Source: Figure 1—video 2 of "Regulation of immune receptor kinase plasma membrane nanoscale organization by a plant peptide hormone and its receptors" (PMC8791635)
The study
The authors use live imaging, biochemistry and immune assays in Arabidopsis thaliana to ask what the receptor kinase FERONIA (FER), cell wall LRX proteins and the peptide hormone RALF23, which FER perceives, do to the immune receptor FLS2 and its co-receptor BAK1 at the plasma membrane.

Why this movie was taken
It compares BAK1-mCherry, expressed from the BAK1 promoter, across genotype and peptide treatment. Variable angle TIRF microscopy images the surface of cotyledon epidermal cells in 5-day-old seedlings. Four panels: A, wild type (Col-0), untreated; B, Col-0 with 1 µM RALF23; C, fer-4 (FER knock-out), untreated; D, fer-4 with RALF23. Treated seedlings were imaged 2–30 min after peptide addition. The single marker is shown in pseudo-colour, brighter meaning more mCherry signal. Acquisition was 2.5 frames per second; the printed clock runs from 1.0 to 20.6 s. Many file frames are duplicates. Scale bar 2 µm.

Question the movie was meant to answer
How is BAK1-mCherry distributed at the cell surface, how does its signal behave over seconds, and do genotype or RALF23 make any difference?

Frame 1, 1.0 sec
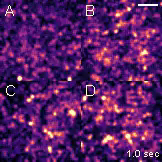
BAK1 is a single-pass receptor kinase in the plasma membrane that works as a shared co-receptor. In other work, FLS2 binds bacterial flagellin (flg22) and recruits BAK1 within seconds to minutes, and the two kinases then start immune signalling. FER is known to support this pairing, and RALF23, perceived by FER with LRE-family GPI-anchored proteins, inhibits it. No flagellin is mentioned here, so the experiment probes how BAK1 is arranged before any immune complex is triggered, and whether removing FER or adding RALF23 changes that. RALF23 had already acted for 2–30 min in B and D, so the movie cannot show its onset.

At this moment BAK1-mCherry is unevenly spread across the epidermal cell surface in all four panels, forming small foci over a weaker, patchy signal. Each focus is close to the resolution limit, so it could be a nanoscale cluster of BAK1 or, for the brightest, a vesicle or endosome just beneath the membrane. Untreated wild type looks dimmer and more even, apart from two intense spots, while the other three hold more bright foci, some grouped into patches. One small area per condition could reflect differences in expression or in illumination depth, so I would not yet credit genotype or peptide. A single frame also cannot say how long foci last.

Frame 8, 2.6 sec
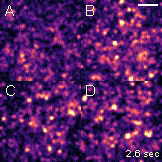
BAK1-mCherry foci turn over within about a second in every panel, but a subset holds its place. In untreated wild type the two intense spots faded by 2.2 s, so they were transient rather than standing features of that surface. In RALF23-treated wild type two bright foci appeared at 2.2 s and were still there at 2.6 s, while a broader BAK1-rich patch stayed put as its bright core weakened. In untreated fer-4 several foci barely moved, though a neighbouring chain broke up. RALF23-treated fer-4 also kept some foci, lost a bright group and gained others.

Stationary foci suggest BAK1 held in place, perhaps by the cell wall, the cortical cytoskeleton or an endocytic site. The short-lived ones could be clusters assembling and dispersing, or vesicles passing through the thin illuminated layer; the faintest flicker may be noise. Because fer-4 has both kinds, FER is not strictly required for either. Longer-lived foci look scarcer in untreated wild type, but 1.6 s is too short to attribute that to genotype or peptide.

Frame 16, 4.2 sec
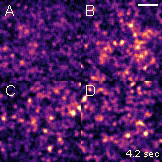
BAK1 is now separating more clearly into positions it keeps and assemblies that reshuffle within a second. Untreated fer-4 shows the steadiest positions: at least five foci return to nearly the same places after 1.6 s, some varying in brightness. RALF23-treated fer-4 also keeps several but loses others. Untreated wild type gains no comparably bright focus, but it does gather BAK1 at one modest site from about 2.6 s, which brightens at 3.4 s and is still occupied, more weakly, at 4.2 s. Its membrane can therefore hold BAK1 in place too, among other sites that only flicker.

In RALF23-treated wild type, one focus holds while a second appears about 0.7 µm away by 3.4 s and also stays, so BAK1 can accumulate at a new site quickly. The neighbouring patch intensified at 3.0 s, then broke into a looser group by 4.2 s; its earlier weakening was therefore fluctuation, not loss. This fits BAK1 repeatedly gathering and dispersing within a favoured membrane region, though vesicles just beneath it could contribute.

The larger number of bright, persistent foci without FER suggests that FER may normally limit BAK1 confinement, with RALF23 possibly mimicking its loss. That is a guess from one area per condition.

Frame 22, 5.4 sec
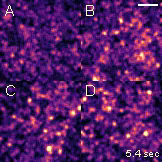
BAK1 keeps its hold on position best where FER is missing. In untreated fer-4, at least five foci occupy the places they held 1.2 s earlier. Several dim and recover in between, as if molecules were exchanging or blinking at a fixed site, while one focus is lost by 5.0 s. RALF23-treated fer-4 retains two strong foci throughout and gathers a new cluster by 5.0 s, so BAK1 can still assemble there without FER. It also refills, from 4.6 s onward, a site that had flickered at 3.0 and 3.8 s and was empty at 4.2 s, which suggests that the place outlasts its visible BAK1.

RALF23-treated wild type reshuffles more. One of the paired foci described as staying vanished by 4.6 s and its partner has faded by now, so that pair lasted only about two seconds. The large BAK1-rich patch regained a bright core at 4.6 s and keeps it, which supports a favoured region with a changing interior.

Untreated wild type still holds modest BAK1 at the site it filled around 3 s and at a second one, so its difference may lie partly in how much BAK1 gathers, rather than in whether sites exist.

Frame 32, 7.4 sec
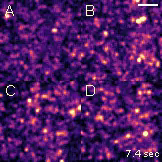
RALF23-treated wild type now shows BAK1 holding some positions for longer than its earlier pair of foci did. One focus spans the whole 2 s, dimming and recovering. Another, about 1.6 µm away, brightens at 5.8 s and fades only by 7.4 s. The favoured patch gathers intensely at 5.8 s, loosens by 7.0 s and has compact foci again at 7.4 s, supporting repeated local gathering.

A much stronger BAK1 signal appears about 3.5 µm from that patch's core at 6.2 s, with a smaller neighbour, and rounds up into one spot by 7.0 s. At 7.4 s it is stretched to about 1 µm, with the spot's old position at one end and an equally bright position about 0.5 µm away at the other. Its brightness and abrupt stretching make an endosome or secretory vesicle starting to move beneath the membrane at least as plausible as a BAK1 cluster.

Both fer-4 samples retain several sites but lose prominent ones: in untreated fer-4 the brightest focus dims sharply at 5.8 s and is gone by 6.6 s. Untreated wild type keeps its modest site until 6.6 s, then brightens another at 7.0-7.4 s. Differences in persistence therefore look relative rather than absolute.

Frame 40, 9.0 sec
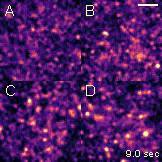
BAK1 is now lost quickly from one place and held steadily at others. In RALF23-treated wild type, the stretched bright pair keeps only its newer end at 7.8 s, about 0.5 µm from where the spot sat at 7.0 s, and is gone by 8.2 s with no obvious spreading halo. If it is one object, it moved at roughly 0.6 µm/s before vanishing. That favours an endosome or secretory vesicle travelling beneath the membrane and leaving the illuminated layer over a cluster dispersing, though at 0.4 s per image a fast fusion and spread, or two separate objects, could be missed. Elsewhere in that cell one focus stays bright throughout, while the BAK1-rich patch links its foci into a short chain at 8.2 s and then loosens into diffuse signal: the region persists as its compact clusters dissolve.

Both fer-4 samples keep several positions. With RALF23, the strongest focus and two neighbours barely move, so confinement there does not require FER. Without peptide, three foci hold and another, gained by 8.2 s, remains.

Untreated wild type's bright focus falls to modest signal by 7.8 s, yet that site still holds BAK1 at 8.2 and 8.6 s and only weakens at 9.0 s. What is brief there is the bright accumulation, rather than the site.

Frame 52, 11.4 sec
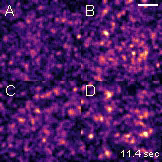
BAK1 now holds some positions for at least 2.4 s in every condition. In untreated wild type one modest focus stays at its site throughout, dimming briefly, so my view that bright BAK1 sites are short-lived there was too strong. These cells therefore do confine BAK1, though at fewer or weaker sites.

RALF23-treated wild type combines several lifetimes. One bright focus barely moves, while another switches on by 9.4 s and is gone by 10.6 s without visible travel or spread, suggesting rapid dispersal, a vesicle leaving the illuminated layer, or perhaps bleaching. The favoured patch gathers BAK1 into an elongated core that lasts until 11.0 s, then splits into smaller foci by 11.4 s. Slow consolidation and quick break-up suggest weakly bound molecules kept in a shared region.

Untreated fer-4 loses one strong focus by 10.6 s but keeps others, more weakly. RALF23-treated fer-4 retains its strongest focus and gains several, so new accumulation needs no FER.

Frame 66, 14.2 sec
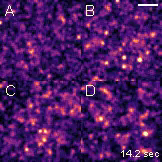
BAK1 consolidates into compact foci, mostly at places it had used before. In RALF23-treated wild type, a strong focus returns by 11.8 s to the edge of the favoured patch, where one end of the earlier elongated core had been. It stays within about 0.1 µm until 14.2 s, briefly elongating at 13.0 s, as the diffuse streak beside it thins. That fits BAK1 captured locally from a loosely held pool, though a docked vesicle is also possible. Two further compact foci form about 1.5 µm away, one by 13.8 s and one by 14.2 s, so gathering is starting beside the original core. The older focus outside the patch is lost at 13.8 s but returns to its site by 14.2 s, so the site apparently outlasts its visible BAK1.

Untreated fer-4 builds a group of foci from 12.2 s onward around two positions that already held BAK1 at 9.0 s, so patch-like gathering requires neither FER nor added RALF23. RALF23-treated fer-4 keeps its strongest focus throughout while others dissolve.

Untreated wild type now holds two sites for the full 2.8 s, one varying in shape, while another bright focus lasts under a second. Lasting confinement is therefore shared, and any genotype or peptide effect would be one of degree.

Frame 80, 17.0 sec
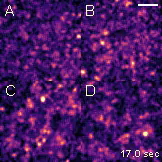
BAK1 shifts its gathering to a neighbouring stretch of membrane while many compact foci dissolve. In RALF23-treated wild type, the strong focus at the edge of the original patch fades sharply by 14.6 s after almost 3 s in place, and the two foci that had formed about 1.5 µm away weaken by 15.4 s. BAK1 then regroups beside those two as an elongated assembly from 15.8 s. The richest area in that part of the membrane is now centred about 1 µm from the old core, which has thinned. The favoured region is therefore not fixed: either BAK1 drifted, or one region emptied while its neighbour filled, which suits the absence of any visible travelling focus. A separate focus outside both areas holds its position throughout.

RALF23-treated fer-4 keeps its strongest focus in place for the full 2.8 s, though a neighbour dims. In untreated fer-4, the grouped foci loosen and reform, and a new focus appears at 16.2 s and is intense by 16.6 s, probably either rapid clustering or a vesicle arriving.

Untreated wild type holds one site nearly throughout, while another fades and regains bright BAK1 by 16.6 s. Such reuse suggests that a local scaffold, perhaps wall or cytoskeleton, outlasts the BAK1 it gathers, with or without FER.

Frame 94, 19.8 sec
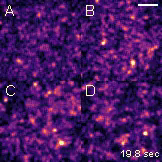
BAK1 gathers again into one compact accumulation, at a position it already occupied. In RALF23-treated wild type, the newer BAK1-rich area holds a loose group at 17.4-18.6 s, crowds into several bright foci by 19.4 s and leaves one intense focus among weaker ones at 19.8 s. That focus lies within about 0.1 µm of a site that has held modest BAK1 since 17.0 s, apart from an upset at 18.2 s. Filling of an established site while its neighbours disperse therefore fits better than clusters travelling together to merge, although 0.4 s images could miss short, fast moves. The focus outside the area keeps its position throughout, so BAK1 is stably held there while it reshuffles nearby.

In untreated fer-4, the intense focus vanishes between 17.8 and 18.2 s without visible travel or spread, leaving a vesicle or rapid dispersal possible; another site brightens, fades and brightens again. RALF23-treated fer-4 still retains its strongest focus, while a transient one lasts a single image.

Untreated wild type keeps a new site from 18.6 s, and its reused site dims to weak signal. Confinement thus remains common to all conditions; its frequency and duration would need measuring across many cells.

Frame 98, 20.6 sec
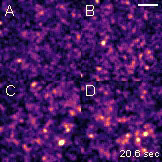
BAK1 continues to gather and disperse around sites that hold steady, and this final 0.8 s shows both behaviours in every condition. In RALF23-treated wild type, the intense focus built inside the newer BAK1-rich area is still compact at 20.2 s but has become a weak, elongated signal by 20.6 s, while smaller foci appear around it. That fits BAK1 loosening back into a locally retained pool, and the focus outside the area remains fixed.

In untreated fer-4, one site brightens in place and stays intense, suggesting local recruitment or a vesicle docking. RALF23-treated fer-4 keeps its strongest focus and gains another about 1 µm away by 20.2 s, while a separate bright spot lasts a single image. Untreated wild type holds its site from 18.6 s.

Neither FER nor added RALF23 is needed for BAK1 to form lasting foci. My guess that FER limits confinement now has some support. Over the whole run, just over half of the brightest foci in either fer-4 sample are found at the same place 2 s later, against roughly a quarter to a third in either wild-type sample. RALF23-treated wild type began about as bright as the mutants, so brightness alone does not explain this. One area per condition still cannot establish it.

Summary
BAK1 is a co-receptor kinase of the plasma membrane, known to join flagellin-bound FLS2. No flagellin is mentioned, so this is probably its resting organisation, seen through a tagged protein (tags on BAK1 are reported to impair its immune function, PMC5383397). In all four conditions BAK1 combines a weaker, patchy pool with foci near the resolution limit. Some foci last one or two images, others keep their place for seconds. In untreated fer-4, one position holds BAK1 from 1.0 to 20.6 s, flickering in brightness; in RALF23-treated fer-4 the strongest focus is in place from 3.0 to 20.6 s. Untreated wild type is dimmer and more even, but one site holds from 8.6 to 20.6 s, brightest at 16.6-17.0 s. In RALF23-treated wild type a micrometre-scale region repeatedly gathers and releases BAK1 until about 14 s; a neighbour about 1 µm away then becomes the richer one, so the region is not permanent. Local trapping by wall, cytoskeleton or lipids is probable but not shown.

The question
The movie answers this partly. BAK1-mCherry is unevenly distributed, and transient and persistent foci coexist in every condition, so neither FER nor added RALF23 is required for foci. Two differences appear. Untreated wild type has fewer bright foci, most plainly in the first seconds. Persistence follows genotype: of the brightest foci, about 55-58% in either fer-4 sample are refound at the same place 2 s later, against 26% in untreated and 34% in RALF23-treated wild type; after 8 s the values are about 34-43% against 12-15%. RALF23-treated wild type thus starts rich in foci, like fer-4, but reshuffles more like wild type. RALF23 makes no consistent difference in fer-4. This suggests that losing FER steadies BAK1 foci, while RALF23 in wild type adds bright foci without the same steadiness. A companion movie of the study agrees in direction: another untreated wild-type area loses positions quickly (21% at 2 s), and lrx3/4/5 keeps more (41%). One small area per condition cannot exclude differences in expression, illumination or cell.

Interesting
1. BAK1 returns to sites after fading, including in fer-4, as if a scaffold outlasts its cargo. I am fairly sure of the reuse: after 16 s, 9-31% of bright foci are refound, against 2-4% when positions are shifted at random. I am less sure of the cause. Wall and cytoskeleton are known to constrain FLS2 (PMC6601011), so repeat this after disrupting actin, microtubules or wall attachment.

2. Very bright BAK1 spots vanish between images without visible spread, as in RALF23-treated wild type by 8.2 s and untreated fer-4 by 18.2 s. The first apparently shifts about 0.5 µm before vanishing, which favours a moving endosome or secretory vesicle. Foci lasting only a second or two are too brief for a whole clathrin cycle (mean 10-20 s in Arabidopsis roots, PMC5401915). I am fairly unsure, because rapid dispersal looks similar at 0.4 s. Image faster with endosomal, clathrin and exocyst markers.

3. Signal dims in all four samples, and the diffuse part most in the two with RALF23, yet the strongest focus in RALF23-treated fer-4 stays bright. BAK1 there may be replenished, or simply abundant. I have low confidence: bleaching probably contributes, and that focus sits near the display maximum, which would hide a decline. Measure raw intensities against bleaching controls, and use photobleaching recovery or single-particle tracking to test exchange.

